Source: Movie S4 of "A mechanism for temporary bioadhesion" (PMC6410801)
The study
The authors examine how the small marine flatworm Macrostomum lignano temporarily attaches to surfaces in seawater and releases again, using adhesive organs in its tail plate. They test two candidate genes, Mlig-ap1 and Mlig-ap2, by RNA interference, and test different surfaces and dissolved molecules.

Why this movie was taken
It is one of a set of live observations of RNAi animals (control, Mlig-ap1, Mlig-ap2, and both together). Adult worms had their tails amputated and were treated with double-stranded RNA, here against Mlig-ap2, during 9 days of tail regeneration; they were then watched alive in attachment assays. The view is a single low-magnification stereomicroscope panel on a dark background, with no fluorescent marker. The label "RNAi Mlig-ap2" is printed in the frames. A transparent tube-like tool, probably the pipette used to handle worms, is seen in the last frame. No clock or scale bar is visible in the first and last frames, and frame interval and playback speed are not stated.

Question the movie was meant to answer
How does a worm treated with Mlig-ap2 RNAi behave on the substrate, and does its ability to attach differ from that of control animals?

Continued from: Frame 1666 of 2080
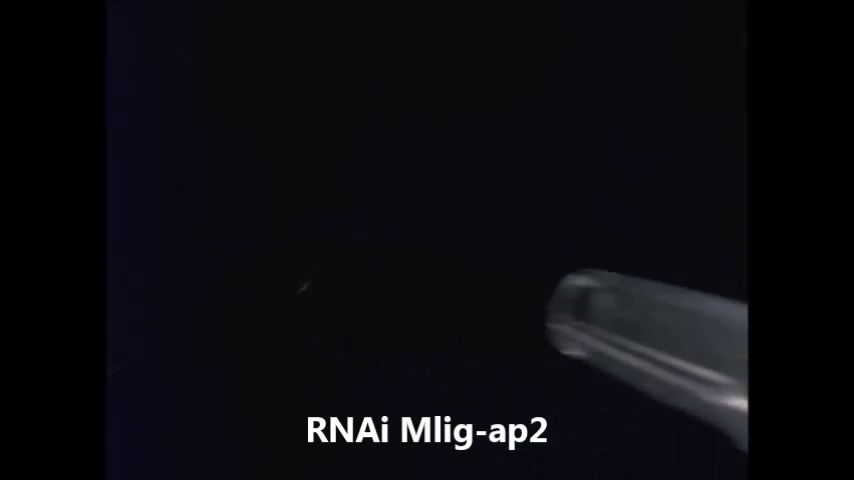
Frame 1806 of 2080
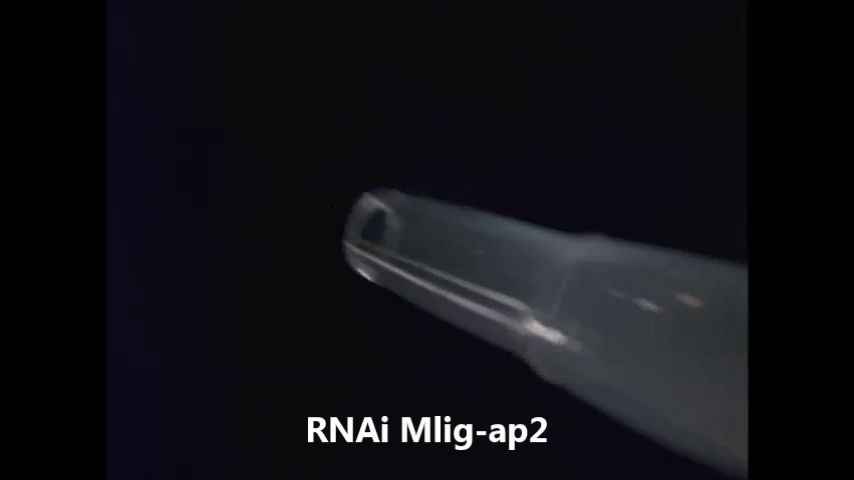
The worm is carried across the field, recovers its bending and is sucked up again, with no sign that its tail gripped either surface. The field holds no recognisable animal while the pipette waits at its edge; the worm then appears suddenly at the far side and is swept out of view at once, which fits expulsion although it is not caught leaving the mouth. If so, even a pause inside the tube gave no hold strong enough to keep it there. The field is then moved after it, debris sliding past, and the worm returns as a compact ball.

It uncoils into an S, probably as longitudinal muscle relaxes on one side and contracts on the other. Its gut-bearing end, first on the far side from the pipette, comes to lie toward it while the pale end swings away. The likely tail therefore did not serve as a fixed pivot, unlike the brief near-stillness seen before the last capture.

The stretched worm then vanishes although the mouth stops short of where it lay, and a pale smear passes through the wide part of the tube, so it has been drawn in. Easy capture fits glue lacking Mlig-ap2, but settling was again brief.

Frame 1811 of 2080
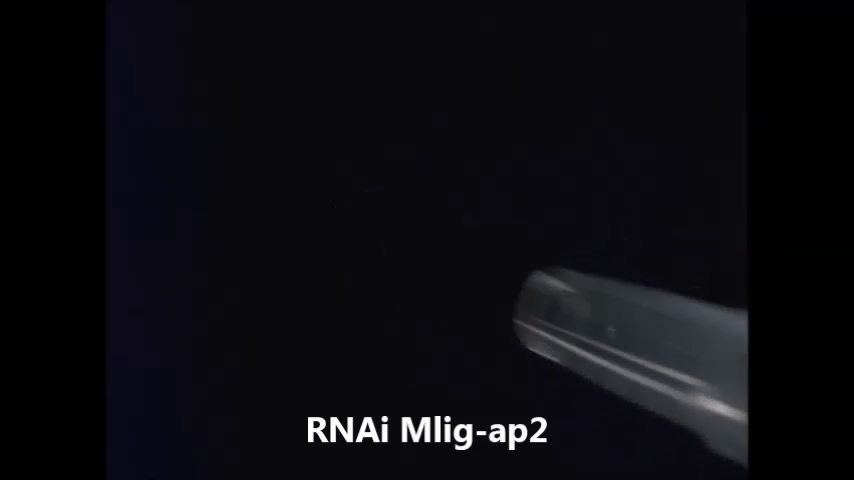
The worm has left nothing attached to the dish: the area the tube covered a moment ago is bare now that the pipette has moved quickly back toward the edge of the field. This agrees with the capture just seen, in which a pale smear passed up the tube, and rules out a tail still gripping beneath it.

The clear tip holds no recognisable body. A small pale speck just inside lacks the worm's size, gut and bending, and the warm marks in the wider part, like those seen before while the worm was outside, have passed out of view. The animal is probably farther up, suspended or clinging unseen.

The retreat is too quick for the pull on the worm to be judged. The bare dish fits glue that cannot bind the substrate without Mlig-ap2, but it confirms the last capture and adds no new attachment test.

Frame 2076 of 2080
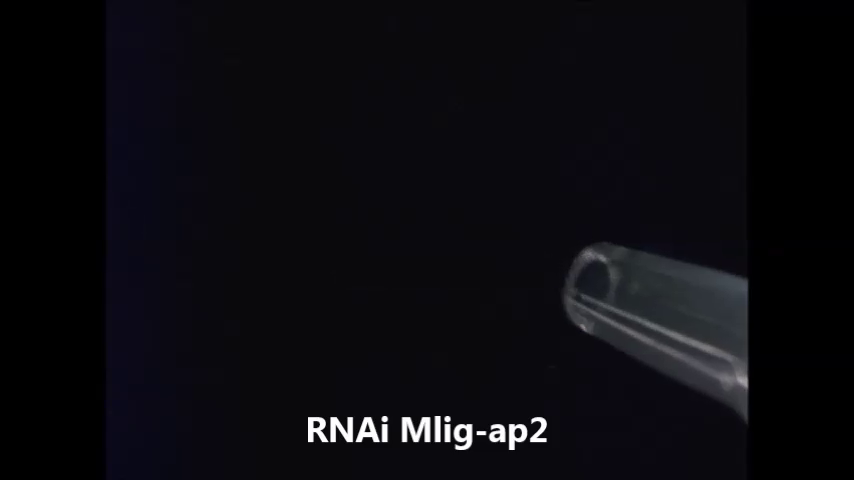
The worm is let out gently beside the pipette, bends and extends there for a while, and is gone as soon as the tube nudges forward. After an empty stretch a short body lies just outside the mouth, its pale end nearest the rim. It slides clear by about half a body length, stays compact, probably through body-wall contraction after handling although tilt could contribute, and then extends its pale head end away from the tube into a shallow S. The faint trail on the tube side accompanies the animal and is not clear evidence of a jet.

While the head extends, the gut-bearing end shifts by only about a fifth of a body length, as it did once before, so a weak or passing tail contact is possible. It does not last: within about four frames, after only a small advance of the pipette, the worm is gone and stays out of sight while the tube rests. Reuptake is likely, though no body is seen inside, and the pale speck in the tip moves with the tube.

Across the movie, an animal with working muscle is moved again and again without a lasting tail anchor. In the study's control (Movie S2) the tail stays put while the body swings, even with the pipette mouth placed over it. The contrast is what loss of the substrate-binding protein should produce.

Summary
In earlier work, *Macrostomum lignano* holds on with tail-plate adhesive organs: Mlig-ap2 binds the substrate, Mlig-ap1 links it to the anchor cell, and a second gland's secretion releases the hold (PMC8621496). This worm rebuilt its tail under Mlig-ap2 dsRNA, so its new glue should lack the substrate-binding part.

From frame 1 to about 375 the worm curls, reverses its bends and leaves head first, with no lasting tail anchor. In a lower-magnification view from about 409, possibly of another individual, a worm bends from S to U to hook beside a pipette (426–466) and is then repeatedly sucked in and expelled. Its body is seen inside the tube after capture (about 589, 757, 877, 1517 and, as a smear, 1793) and leaving the mouth or crossing the field as a blur (997, 1101, 1341, 1585). Other captures (1177, 1413, 1649, 1933) and releases (665, 801, 1469, 1701, 1861) are inferred from sudden changes. Active bending shows working muscle. From 1621 to 1641 the probable tail stays nearly still, but the worm is then pulled tail-first to the mouth.

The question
The Mlig-ap2 RNAi worm bends and moves actively but shows no lasting attachment to the dish or the pipette. Each visible capture takes only a few frames, the dish is bare after the tube withdraws (1191, 1666, 1811), and the worm is expelled even after long pauses inside (by 997 and 1341). The control movie (Movie S2) behaves differently: over a stretch of free bending its tail stays within about a fifth of a body length while the head sweeps through most of a body length, and it stays on the dish when the pipette mouth is placed over it and withdrawn. Attachment therefore differs clearly from control, in line with the non-adhesive phenotype reported for this knockdown (PMC8621496). The comparison is qualitative: few animals are shown, flow force is unknown and probably unmatched, settling times are short, some footage may have been cut (about 1031), and the tail plate, RNAi efficiency and glue secretion are not visible.

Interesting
First, the probable tail barely moved while the head swept or extended (1621–1641 and 1905–1929). Residual Mlig-ap2, or Mlig-ap1 alone, might give a weak hold, or the tail may simply have rested there. Confidence is low. Calibrated flow on settled control and RNAi worms, with high-magnification tail imaging and staining for glue footprints, would separate these.

Second, worms were often compact after expulsion and then uncurled (about 809–865, 1105–1165, 1753–1785 and 1861–1917), though one came out nearly straight (1469). This could be mechanosensory contraction followed by recovery. Confidence is moderate for the shape change but low for the cause, because tilt shortens the outline too. Side-view filming with graded jets, with and without a muscle relaxant, would test it.

Third, the bend reversed from the pale end toward the gut-bearing end (436–466). It could be a head-to-tail steering wave used for turning without a tail pivot. Confidence is moderate that bending was active, but low for the wave from one event. Midline tracking in undisturbed control and RNAi worms would test its direction and whether lost adhesion changes it.

